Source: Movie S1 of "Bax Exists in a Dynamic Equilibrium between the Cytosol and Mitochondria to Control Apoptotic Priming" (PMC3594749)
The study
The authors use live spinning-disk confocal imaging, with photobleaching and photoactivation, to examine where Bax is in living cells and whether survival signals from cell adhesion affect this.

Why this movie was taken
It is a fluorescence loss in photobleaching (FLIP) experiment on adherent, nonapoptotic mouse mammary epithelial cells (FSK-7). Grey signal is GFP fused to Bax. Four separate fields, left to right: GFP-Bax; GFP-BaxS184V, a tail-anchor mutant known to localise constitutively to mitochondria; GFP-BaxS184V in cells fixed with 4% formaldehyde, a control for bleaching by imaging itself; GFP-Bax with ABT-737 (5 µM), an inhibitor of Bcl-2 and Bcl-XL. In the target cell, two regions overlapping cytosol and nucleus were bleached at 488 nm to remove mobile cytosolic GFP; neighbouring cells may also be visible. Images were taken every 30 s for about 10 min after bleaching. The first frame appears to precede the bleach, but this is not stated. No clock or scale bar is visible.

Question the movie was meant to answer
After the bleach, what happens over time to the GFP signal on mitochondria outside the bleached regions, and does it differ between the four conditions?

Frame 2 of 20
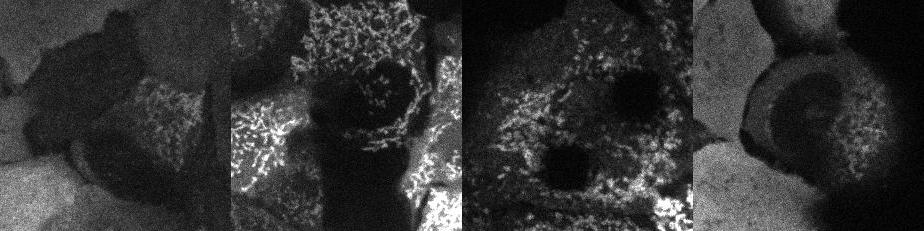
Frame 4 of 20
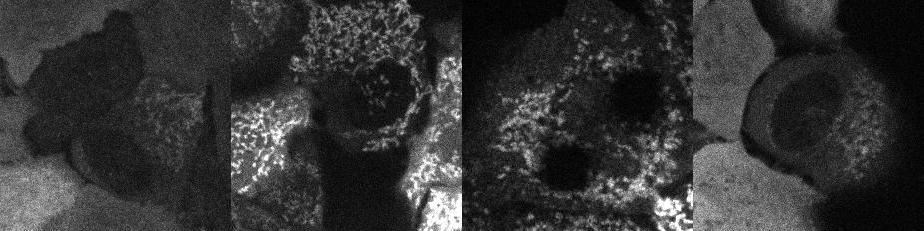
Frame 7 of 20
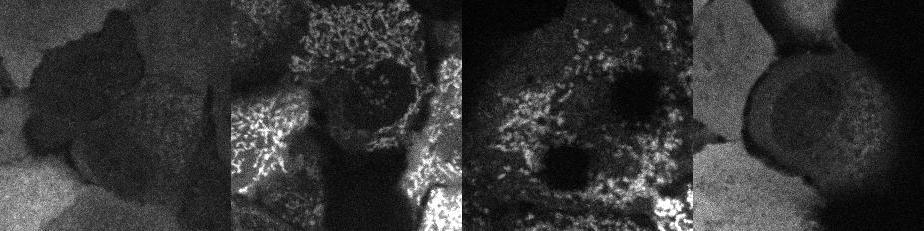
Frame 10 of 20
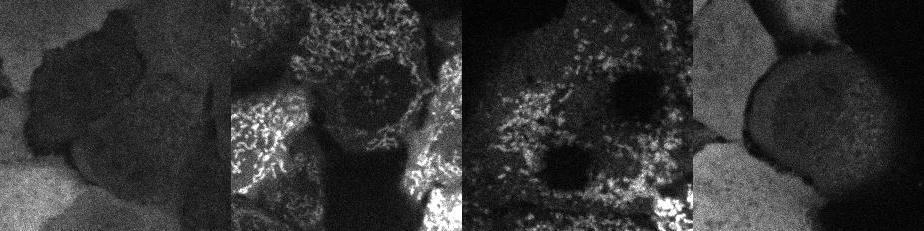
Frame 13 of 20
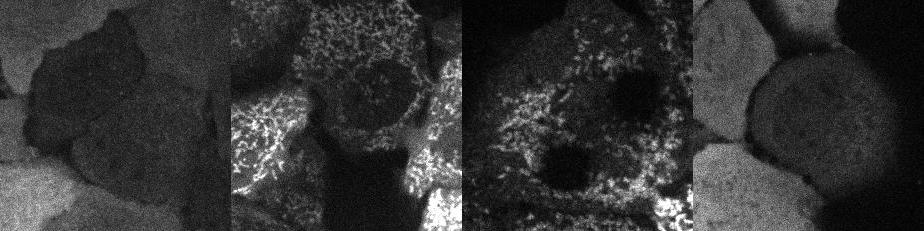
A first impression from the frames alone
The mutant's incomplete loss may partly be a nonzero exchange equilibrium, not only a slow off-rate. Protected and bleached mitochondria in the mutant cell move toward each other in brightness, whereas wild-type mitochondria flatten into the cytosol. With a one-time bleach, label ends distributed according to the steady-state partition. The mutant starts with strong mitochondrial contrast and loses only part of its label, so its network should remain visible even after full exchange. The wild type starts nearly diffuse in unsaturated neighbours, so near-zero final contrast is expected. Inference: the fraction of mutant contrast lost cannot be read directly as dissociation. The dimming is still visibly slower than wild type, but the size of the difference could be overstated.

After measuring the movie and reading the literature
Bax mutant's slow release may be partly re-binding
In the one cell that could be measured, part of the lasting mitochondrial glow of a sticky Bax mutant is best explained by released molecules binding again, so how much slower the mutant lets go cannot be read directly from how much glow is lost.

What cannot be tested comes first. The decisive tests, repeated cytosolic bleaching and longer imaging, are not in this material, and one mutant cell is all the movies offer. Rebinding as the cause is therefore inferred.

Bax moves between cytosol and mitochondria. The authors bleached once and timed the dimming of protected mitochondria: ~70 s for wild type, ~600 s for mutant S184V. The first reader argued that rebinding leaves a visible network even after full exchange.

Seen: in that cell, protected mitochondria fell from 0.96 to 0.53 of pre-bleach contrast. Bleached mitochondria gained contrast in one of two zones (left 0.10 to 0.29; lower 0.21 to 0.22). Fixed cells kept 97% and neighbours were steady, so imaging bleaching is minor. One part of the observation failed my measure: wild-type contrast did not reach zero but ended at 0.32-0.48 in four of four usable cells. Some of that is filter residual.

Inferred: in a closed, well-mixed cell, label settles at the fraction that survived the bleach. Survival was 0.41-0.46, and the protected decay extrapolates to 0.43 +/- 0.05. The gap between protected and bleached mitochondria should decay at the off-rate alone; it gave 295-309 s (left) and 353-386 s (lower), with 242 s from plain region means and 190-303 s if an offset is allowed. A joint fit gave 309-315 s, and 600 s fitted about four times worse. Simulation shows a true 310 s can look like 568 s when the plateau is ignored.

Against: the joint fit without the survival constraint predicts 0.34; Figure S1B shows no visible cytosolic mutant; Figure 1B levels off near 75%, as a stable pool could give; wild-type cells show a similar fitted plateau; moving or fusing mitochondria could mimic exchange.

The published curves do not settle the size. By-eye refits of Figure 1A give two- to fivefold depending on plateau treatment. The supplement says half-times came from non-linear regression but not which model, so a mismatch between fits is a suspicion only.

The paper already reports exchange, rebinding and an equilibrium favouring mitochondria (Figure 2). Compartment modelling of FLIP is established (PMC3557157). What remains is a modest caution: in one of one mutant cells, fractional loss appears to understate the off-rate. The mutant still leaves more slowly than wild type: 300-390 s against 40-112 s in four wild-type cells.

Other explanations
1. Slow one-way release, ~600 s, no rebinding (about 15%). For: zero-plateau fit gives 571-609 s; lower zone flat. Against: worse by AIC 4-7; left zone gains; the paper's Fig 2C shows rebinding.
2. Stable mitochondrial pool (about 15%, may coexist). For: a gap offset of 0-0.2 is allowed, AIC -2.0 to +1.9; the discussion proposes a Bcl-XL-held fraction; Fig 1B mutant levels off near 75%; wild-type residuals. Against: an offset is not clearly needed.
3. Mitochondrial movement or fusion brings label into the left zone and closes the gap (about 7%, may coexist). Not excluded. Partial counter: in the K179M cell the gap did not close in 9 min (protected 0.70 -> 0.98, bleached 0.09 -> 0.25), but that cell gains total signal, so it is a weak control.
4. Imaging bleaching, focus or display (about 3%). Against: fixed cell and neighbours steady.

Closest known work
PMC3594749 (source, opened) is nearest: reports the mutant's slow loss, exchange and rebinding. What is left as new is only the consequence: fractional loss after one bleach understates the mutant's off-rate, with an estimate from one cell.
PMC3557157 (opened, passages): FLIP with multi-compartment modelling gives exchange rates for protein aggregates. Same principle, different protein.
PMC5864878 (opened, passages): ODE model with Bax retrotranslocation at 0.05 per s; no S184V FLIP reanalysis in passages read.
PMC9613888 (opened, passages): FRAP/FLAP of Bcl-XL exchange with one-phase fits; no S184V reanalysis in passages read.
PMC5020405 (opened, passages): Bax and Bak pools set by different retrotranslocation rates.
PMC8205911 (not opened, abstract only): estimating binding parameters from FRAP.
Todt 2015 EMBO J did not come up in searches and was not read; it may compare such mutants.

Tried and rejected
Earlier claim of "four- to fivefold" from Fig 1A: withdrawn as a firm number. By-eye refits: free plateau 67 s and 334 s (5-fold); both plateaus fixed at 40%, 80 s and 293 s (3.7-fold); both zero, 278 s and 593 s (2.1-fold); initial slopes 4.5-fold. A free-plateau rate is also not koff in the model, and Fig 1B, not refitted, looks slower.
Nucleus as cytosol proxy: rejected, it is bleached. Lower zone as evidence of rebinding: rejected, flat. K179M as closed control: rejected, mean rises 13.6 -> 21.3 grey levels. Own-panel noise estimates are inflated where mitochondria move, but end/start ratios barely changed. S3 DKO cell: too noisy. FAK-inhibitor cell ended at 0.74, no inference drawn. Movies S6 and S7 not opened, off-topic.

